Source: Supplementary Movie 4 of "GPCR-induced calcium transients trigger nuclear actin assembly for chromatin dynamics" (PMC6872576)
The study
The authors use cultured NIH3T3 mouse fibroblasts to ask whether signals received at the cell surface through G protein-coupled receptors, and the calcium signalling linked to them, affect actin inside the nucleus. They film living cells while adding receptor ligands or drugs that change calcium.

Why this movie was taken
It is the single-cell example for thrombin, a physiological ligand of such receptors, used at 0.2 U/mL. The cell stably expresses nAC-GFP (shown in gray), an anti-actin nanobody (actin chromobody) fused to GFP and a nuclear localization sequence, so it reports actin mainly in the nucleus. The probe binds actin and is not itself a filament-only marker; its distribution is what is read. Single panel, live confocal imaging, one frame every 4 s, clock in min:s from 00:00 to 02:00. Scale bar 10 µm. The description does not say exactly when thrombin was added relative to 00:00; in companion movies the stimulus is added at time zero.

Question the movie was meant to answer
Does the distribution of the actin probe in the nucleus change during thrombin treatment, and if so when, where and for how long?

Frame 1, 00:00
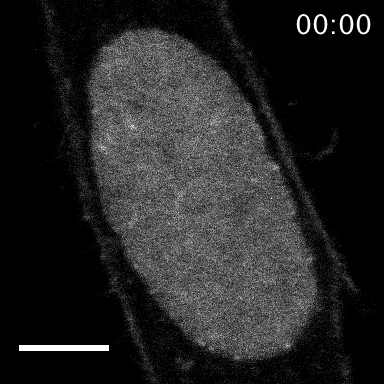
This fibroblast carries thrombin receptors at its surface and a pool of actin inside its nucleus, and the experiment asks whether the first can act on the second within two minutes. In other work, thrombin cleaves protease-activated receptors, and Gq then drives phospholipase C to make IP3, which releases calcium from the ER within seconds; the ER is continuous with the nuclear envelope, so calcium can rise in and around the nucleus. The same receptors also activate RhoA through G12/13. Nuclear actin is normally kept largely monomeric while importin-9 brings it in and profilin-linked export takes it out, but formins can assemble it into filaments.

At this moment the nucleus holds almost no assembled actin: nAC-GFP is spread almost evenly through the nucleoplasm, with no network or continuous rim, as expected if most of the probe is free or bound to monomers or very short polymers. A few weak puncta near one side and at the envelope may be small actin clusters, and very faint short streaks near that flank and near the centre suggest a low basal level of polymer, though all are close to the noise. Slightly dimmer patches may be nucleoli. A little probe outside the nucleus marks the actin-rich cell edges flanking it. If thrombin was added at time zero, this is effectively the baseline.

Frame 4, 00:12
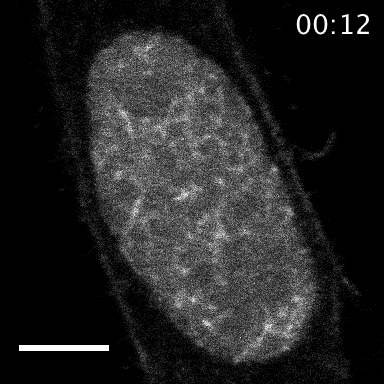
The nucleus is now assembling actin throughout its interior, within about 12 s. nAC-GFP stays nearly uniform until 00:04, apart from a faint streak near one flank, gathers into short streaks and clusters by 00:08, and by 00:12 marks a patchy meshwork of short filament-like structures through the nucleoplasm and along parts of the envelope, with the flank streak clearly strengthened. Between them the diffuse signal has dimmed by nearly a fifth while the nucleus as a whole gains no probe, so the probe is probably being redistributed onto new polymer from the existing nuclear pool. Sites deep inside appear as early as peripheral ones, with no clear wave from the rim. The largest structure-free area was as bright as the rest at the start, so it is unlikely to be simply a nucleolus; it probably shows how far the free pool has fallen.

If thrombin arrived at time zero, the lag of a few seconds fits IP3-driven calcium release better than transcription or slow transport. In other work on these cells, thrombin-triggered nuclear assembly needs the calcium-responsive formin INF2 and its partner SUN2 at the inner nuclear membrane [PMC11549082], but neither calcium nor formin is visible here.

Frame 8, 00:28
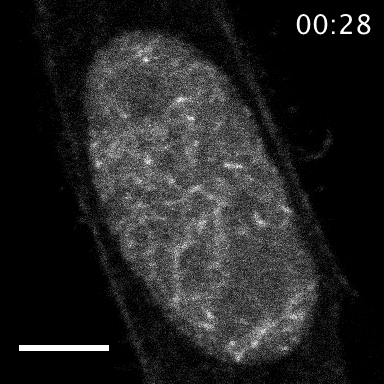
The nucleus is now holding its actin network while continually rebuilding it, so polymer is probably being added and lost at similar rates: the overall degree of structure is almost flat from 00:16 to 00:28, yet individual strands change every few seconds. The streak along one flank fades by about 00:24, while a short rod appears deep on the opposite side at 00:20 and is still there at 00:28. Near the centre, the compact cluster gives way to a thinner, longer line, which by 00:28 belongs to a bent, linked set of strands. The oblique bundle near one nuclear pole lasts throughout, so some filaments are longer-lived, perhaps bundled or anchored.

Formin-driven elongation balanced by cofilin severing could produce this turnover, though filaments drifting through the thin confocal plane would look similar. The strands skirt large smooth regions. These were as full of probe as anywhere else at the start and have lost about a quarter of their brightness by 00:24, so they are probably ordinary nucleoplasm, or chromatin that excludes filaments, showing how far the free pool has been drawn down. Nucleoli would have been dim from the beginning. The network therefore outlasts its first appearance by at least 16 s, with no clear sign of general disassembly yet.

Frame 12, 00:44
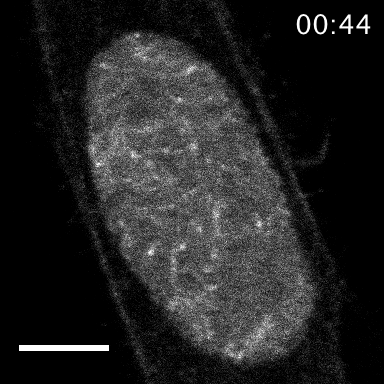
The nucleus is starting to take its actin network apart, with loss now outpacing assembly. Until about 00:36 the polymer still holds: the two strands beside the large smooth region even sharpen, while the oblique link between them breaks up. The balance then tips. The hooked strand shortens, the central one breaks into a short line with aligned puncta, the deep rod is gone by 00:44, and the bundle at the nuclear pole becomes shorter and more diffuse. Some assembly probably continues, since a thin curved filament shows up mid-nucleus around 00:40 before weakening.

Fragments left along the former tracks would fit cofilin severing once formin activity wanes, perhaps as calcium falls, though neither is visible. The more even nucleoplasm suggests probe returning to the diffuse pool. Focal drift could contribute, but the surviving strands keep their places. Bright puncta that persist, such as one near the flank, may be stable remnants. The response therefore looks transient, strongest for roughly half a minute.

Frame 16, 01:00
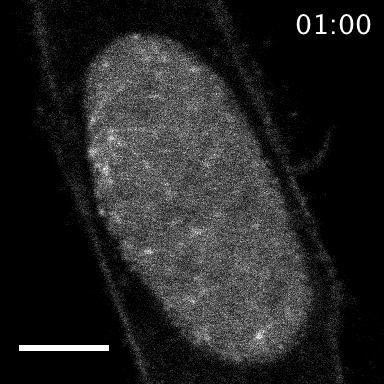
The nucleus has now dismantled most of its internal actin network, with roughly a third of the added structure still present a minute into the movie. Loss is not steady: at 00:48 the hooked strand briefly reappears as a longer arc reaching toward the centre, and the polar bundle sharpens, so some assembly or bundling probably continued. By 00:52 the arc is retracting into short pieces, by 00:56 mainly puncta and faint lines remain, and at 01:00 the interior is much more even but still carries weak spots and short lines.

The most conspicuous survivors are peripheral: clusters along one flank of the envelope, a fading line running inward from it, and a compact spot left from the polar bundle. These may be more stably bundled or anchored actin. The diffuse signal in the largest strand-free region climbs back almost to its starting level as the filaments vanish, which favours depolymerization and probe release over bleaching. Severing by cofilin after formin activity ends remains a plausible but unseen mechanism.

The nucleus itself has also begun to narrow, its optical section now about 3–4% smaller than at the start. Gentle squeezing, volume loss or a slow tilt could do this, so a small focus change cannot be excluded.

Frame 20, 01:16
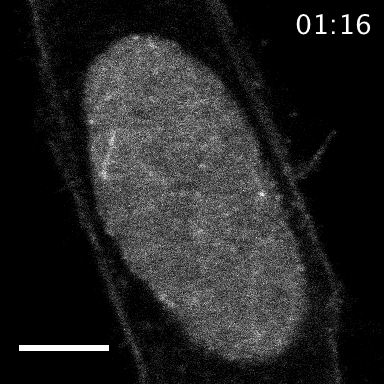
The nucleus continues its disassembly in this interval, but a little actin is still being reorganised into two envelope-associated structures. Clearance is uneven: short oblique streaks form or sharpen mid-nucleus at 01:04, and by 01:08 one of them reaches outward to a punctum at the envelope, about 6 µm away. It stays as a faint curve at 01:12 and fades by 01:16, when nAC-GFP is almost uniform through the interior and about a quarter of the peak structure remains. The punctum at its outer end persists and is at its brightest by 01:16, so this envelope site may nucleate or hold a filament.

The other structure lies just inside the opposite flank, where scattered clusters align by 01:04 and resolve into a straight rod about 5 µm long by 01:16. Fragments may have been bundled, or filaments extended between them; a filament settling into the focal plane is also possible. Its straightness suggests a bundle, perhaps protected from severing by crosslinkers, which this probe cannot show. By contrast, the polar spot breaks up and fades after 01:08, so it was not a stable anchor.

The nucleus keeps narrowing, its section now about 5% below the start.

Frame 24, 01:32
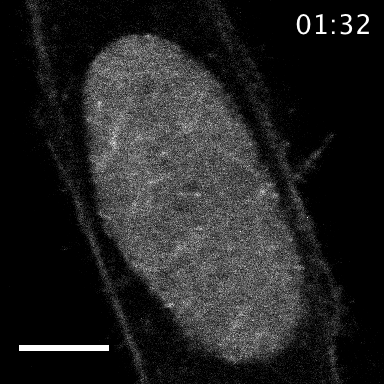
The nucleus has settled into a low level of actin turnover, without rebuilding the network. The flank rod is still mostly intact at 01:20, collapses to a compact patch by 01:24 and puncta by 01:28, and at 01:32 only a shorter streak lies there, so it lasted less than half a minute. Severing or unbundling would explain this, as would the rod tilting out of the confocal plane, and the returning streak could be regrowth or the same bundle re-entering focus.

Elsewhere, faint oblique strands appear mid-nucleus from 01:20, several of them largely gone by 01:28, and a line about 2 µm long lies near the centre at 01:32. Many are close to the noise, but they suggest residual polymerization that no longer accumulates. The envelope punctum on the other side stays in place through the whole interval, and faint strands again run to it, a curved one at 01:24 and a straighter one at 01:32. Repeated strands ending at one spot suggest an anchoring or nucleating site; in other work INF2 associates with SUN2 at the inner nuclear membrane [PMC11549082], though neither is labelled here. A second punctum at the envelope below the old rod also persists. Most nAC-GFP stays diffuse, and the nuclear section continues to shrink, now about 7% below the start.

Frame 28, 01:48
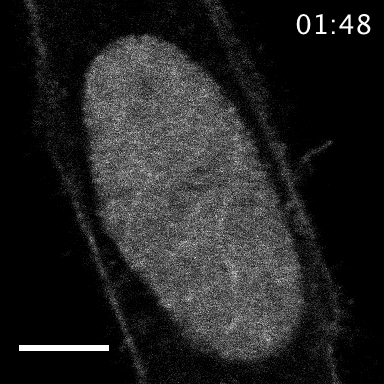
The nucleus stays in its largely disassembled state, with the last conspicuous actin structures disappearing and weak ones replacing them. The central line is largely lost by 01:40, and the flank streak breaks into faint spots, with only a thin trace there at 01:44; a faint curved strand just inside that flank shows briefly at 01:36. In the other half of the nucleus, spots at 01:40 join into a short strand by 01:44 that is still visible at 01:48, while a second faint line begins to extend inward from the envelope, so some polymerization probably continues but builds no network.

The envelope punctum where strands had ended brightens at 01:36, then weakens and is almost lost by 01:48, so it too turns over or leaves the focal plane after about 40 s. The punctum below the old rod remains. The diffuse nAC-GFP stays strong, consistent with actin having returned to a mostly unpolymerized pool.

A dim furrow now becomes visible across the middle of the nucleus, as its section reaches about 8–9% below the start. The narrowing envelope is probably buckling inward and displacing nucleoplasm, although a tilt or local focus change could contribute.

Outside, a thin filopodium-like protrusion bends and seems to shorten, so cell-surface actin is still moving while the nucleus is quiet. No second nuclear wave has appeared.

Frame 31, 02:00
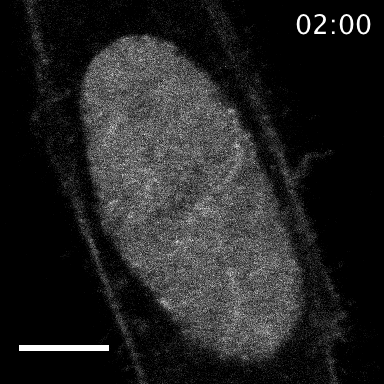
The nucleus ends the movie with its network gone but its shape altered: a dim furrow deepens across its middle, and a weak, extended bright line runs close to it. By 01:52 the line leading inward from one flank is clearer and lines up with the short strand in the distal half. At 01:56 the broken track spans roughly 20 µm, about half of the nuclear long axis. By 02:00 its middle has faded, leaving an arc that curves from the flank toward the furrow, and a faint distal trace that has lasted about 16 s.

Because the arc leads toward the furrow, it may be a fold of the envelope, or actin lying in or along one, as readily as new filaments in the nucleoplasm; low-level polymerization could still explain the separate distal piece. The furrow has stopped coinciding with further shrinkage, as the nuclear section levels off about 8–9% below its start. The envelope punctum across from the arc is still in place at 02:00, so that site is the longest-lived one in this period, though whether it is actin or a pinched envelope is uncertain.

Overall, nuclear actin assembles within about 12 s, peaks until about 00:36 and largely clears by 01:16. This movie has no untreated control. In companion thrombin movies, control nuclei show a similar transient while INF2-depleted nuclei stay even, which supports a real INF2-dependent response.

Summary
In other work, thrombin cleaves protease-activated receptors, and Gq and IP3 then release ER calcium, which can reach the nucleus; in these fibroblasts, nuclear assembly after thrombin needs the formin INF2 and the inner-membrane protein SUN2 [PMC11549082]. Only nAC-GFP is visible here. At 00:00 the nucleus holds mostly diffuse actin probe with a few puncta and very faint streaks. By 00:08 short streaks gather, and by 00:12 a patchy, filament-like meshwork occupies the interior and parts of the envelope. Until about 00:36 the nucleus keeps this network while individual strands come and go, so assembly and loss are probably near balance. Loss then dominates: strands fragment by 00:44, about a third of the added structure is left at 01:00, and about a quarter at 01:16. The diffuse signal between strands falls by about a quarter at the peak and recovers as they vanish, so polymer probably takes probe from the nuclear pool and gives it back. A rod along one flank aligns by 01:04 and collapses by 01:28, and weak strands end repeatedly at one envelope punctum. Meanwhile the nuclear section shrinks by about 8–9% and a furrow forms across it late, with a faint arc running toward it. No second network forms.

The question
Yes, the nuclear probe redistributes: it starts gathering between 00:04 and 00:08, forms a network by 00:12, stays strongly structured until about 00:36, and mostly returns to diffuse by 01:00–01:16. Structures occur throughout the interior and beside the envelope, including a long bundle at one pole; 00:00, 00:28 and 01:16 show the contrast best. The movie answers when, where and how long clearly for one optical plane of one cell. It answers the role of thrombin only partly, because the addition time is unstated and there is no untreated control. Companion movies help: many control nuclei respond transiently to thrombin, while INF2-depleted nuclei stay even. Calcium and INF2 are not shown here, and the probe alone cannot prove that every streak is F-actin.

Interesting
1. The large strand-free areas are as bright as the rest at 00:00, lose about a quarter of their signal by 00:24, and regain it by about 01:00–01:16. They are therefore unlikely to be nucleoli and probably report the free probe pool. Fairly sure of the pattern, less of why filaments avoid them. Co-imaging DNA and nucleolar markers would test it.

2. The nucleus narrows by about 1.3 µm (roughly 7%) and shortens slightly, mostly between about 00:44 and 01:48, and a dim furrow then crosses its middle. The cell shows no matching narrowing where both edges can be followed. Thrombin-driven RhoA contractility or volume loss could buckle the envelope; rotation or focal drift could also contribute. Nuclei in the companion thrombin movie show no average shrinkage, so this may be particular to this cell. Sure of the change, unsure of the cause. Fast z-stacks with a lamina marker, with and without ROCK inhibition, would tell.

3. Several weak late strands end at one envelope punctum that stays for about 40 s, and another envelope punctum lasts from about 01:08 to the end. INF2 and SUN2 at the inner membrane could make such sites, while the late arc may instead follow a fold. Moderate confidence for the puncta, low for the cause. Co-imaging lamin and INF2 would test it.

